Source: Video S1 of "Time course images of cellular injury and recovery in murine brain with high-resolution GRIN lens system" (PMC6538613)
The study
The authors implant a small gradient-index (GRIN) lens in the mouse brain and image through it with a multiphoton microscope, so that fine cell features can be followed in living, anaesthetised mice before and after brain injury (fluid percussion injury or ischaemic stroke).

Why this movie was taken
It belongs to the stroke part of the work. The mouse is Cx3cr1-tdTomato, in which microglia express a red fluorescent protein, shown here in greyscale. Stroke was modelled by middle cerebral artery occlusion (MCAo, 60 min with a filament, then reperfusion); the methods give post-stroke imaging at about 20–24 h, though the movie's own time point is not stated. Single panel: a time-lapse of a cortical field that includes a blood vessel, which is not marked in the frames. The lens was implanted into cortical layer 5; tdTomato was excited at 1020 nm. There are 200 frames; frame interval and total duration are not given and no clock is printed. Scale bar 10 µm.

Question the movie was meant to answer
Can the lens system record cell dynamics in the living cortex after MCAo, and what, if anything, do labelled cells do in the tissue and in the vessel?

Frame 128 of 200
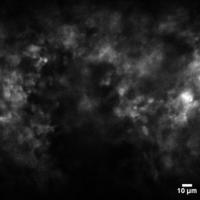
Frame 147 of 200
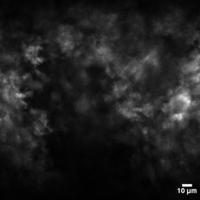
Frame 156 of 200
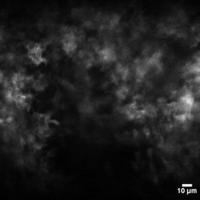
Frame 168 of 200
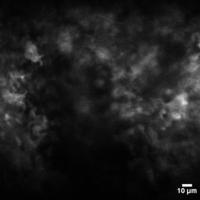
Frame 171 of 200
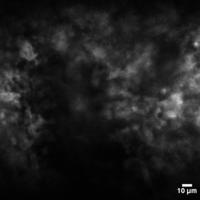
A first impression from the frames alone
Two labelled bodies pass along the large dark area in the same direction, at different but slow frame-to-frame speeds. In the frames, a rounded body of about 8-10 by 5-6 µm advances about 4 µm per frame over roughly 26 µm (142-149). An elongated body of about 9-13 by 4-5 µm then covers about 16 µm in two frames (158-160). The tissue barely moves in either interval. Both head away from the compact cell's end, as do weaker sightings at 15-16, 43-51 and 168-174. Established knowledge: many monocytes and perivascular macrophages express Cx3cr1. Inference: wall-crawling or rolling monocytes, or macrophages moving in a perivascular space. The first body brightens where a faint fragment already lay, so it may have been an arrested cell that let go, rather than one arriving from upstream. A stationary cell that starts to move 1-2 days after stroke would be worth following.

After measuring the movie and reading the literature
Two labelled cells move along a suspected vessel
In one movie of a mouse brain after stroke, two labelled cell-sized bodies, and eight briefer or slower sightings, all move the same way along a dark area that may be a blood vessel; the clearest one seems to creep rather than flow, but the movie has no clock and no vessel stain to prove it.

What cannot be tested comes first. The movie has no clock, no plasma dye, no second marker and no sham partner. Whether the moving cells are inside a vessel, what they are, and whether stroke matters are therefore inferred.

What is seen is solid. Body A, a cell-sized spot, moves 26.9 px (about 27 µm) in seven steps between frames 142 and 149. Body B, isolated on dark ground, moves 9-10 px per frame over frames 158-160. The tissue moves less than 0.5 px per frame. Over the movie, 20 of 20 links in 10 of 10 episodes point the same way. Only A and B are clear fast tracks; the other eight are brief or slow and some may be microglial processes. Shuffled frames never gave more than one three-frame track. In tissue outside the dark area 6 of 13 links pointed down, and artificial upward movers were found 30 of 30 times, so neither drift nor a blind detector explains the one-way pattern. The first reader's refutation tests were run and did not refute it.

How fast is this in real time? One microglial process near body B grows about 1 µm per frame. Published process speeds of 1.6-2.6 µm/min suggest 24-40 s per frame, though this rests on one process; a second attempt failed. On that clock A moves at 6-10 µm/min, a crawling speed, and B at 14-25 µm/min, which is fast for a small vessel. Crawling on the vessel wall is my preferred reading, at about 50%. Against it, crawling cells usually go both ways, whereas all these go one way. Perivascular cells and rolling in faster frames remain real rivals.

The proposal that A was an arrested cell letting go at frame 142 is not supported. It appeared upstream of the faint fragment, at a dark place, with a weak precursor one step further upstream. The fragment did fade afterwards, which I cannot explain fully. A may let go later, at 149-150, but that rests on three dim spots, one of them not unusual.

The source paper already says monocytes and neutrophils flow through the vessel in this video. Fig 6, the only stroke figure, shows no such cell. The nearest paper I opened, PMC9128835, describes flowing, rolling, crawling and adherent leukocytes in cortical venules after microstroke with marked vessels. What remains new is one deep-cortex example, and a doubt whether 'flowing' fits body A.

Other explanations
1. Cell moving in the perivascular space: 22%. For: path hugs the tissue margin, slow. Against: end jump of A. One-way movement does not separate it from crawling. Not excluded without dextran.
2. Rolling or very slow flow, with frames of a few seconds or less: 18%. For: 10 of 10 one way; six episodes of only two frames; A's speed-up at 149-150. Against: the process tip would then grow at 20 µm/min or more.
3. Microglial process, bleb or debris: 9%. For: several slow sightings sit on labelled margin structures. Against: A crosses 27 px and B is isolated on dark ground, 4 to 10 times the process-tip speed.
4. Drift, averaging or separate structures lighting up in turn: about 1%. Against: shuffle, negative image, tissue and artificial-mover controls.

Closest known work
Nearest: PMC9128835 (passages opened): two-photon of leukocytes in cortical venules after microstroke; flowing, rolling, crawling and adherent cells; crawlers displaced 49±29 µm in 30 min, both ways, net with flow. Same kinds of movement, with marked vessels and a clock. Left as new here: only the Cx3cr1-tdTomato label, filament MCAo and a deep-cortex GRIN view.
PMC5332504 (passages opened): CX3CR1-GFP monocytes crawling inside spinal cord vessels in EAE; same reporter gene, other disease and site.
PMC5742122 (passages opened): review of patrolling monocytes, speeds, with or against flow; not brain stroke.
PMC8818753 (passages opened): 60 min MCAo; rolling and adhesion in pial venules peak at 5 h and return to baseline at 15 h, which weakly counts against many rolling cells at 20-24 h.
PMC5854356 (passages opened): neutrophils in capillaries and tissue 24 h after photothrombosis.
PMC6513965 (passages opened): process speeds, used as clock.
PMC10676133, PMC5097435: search abstracts only.

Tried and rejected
Duplicate frames, saturation and drift rejected. Frame averaging rejected: B leaves no trail. Sequential brightening rejected. Raster or registration cause of the one-way bias rejected: tissue links 6 of 13 down, artificial upward movers found 30 of 30. Arrested cell let go at 142: not supported.
Measurements that went against or failed to help: frame interval not recoverable; a second process clock on the compact cell failed, the tip jumping between structures; unregistered process tip had one outlier and slope 0.64, registered 1.0; one-frame image correlation was nearly symmetric (12 px: 0.035 down, 0.022 up in the main dark box; negative both ways in the margin box), so it lends almost no support; the spot for A in frame 151 is not rare (11 of 180). Frames 197-200 dropped as window-edge artefacts.

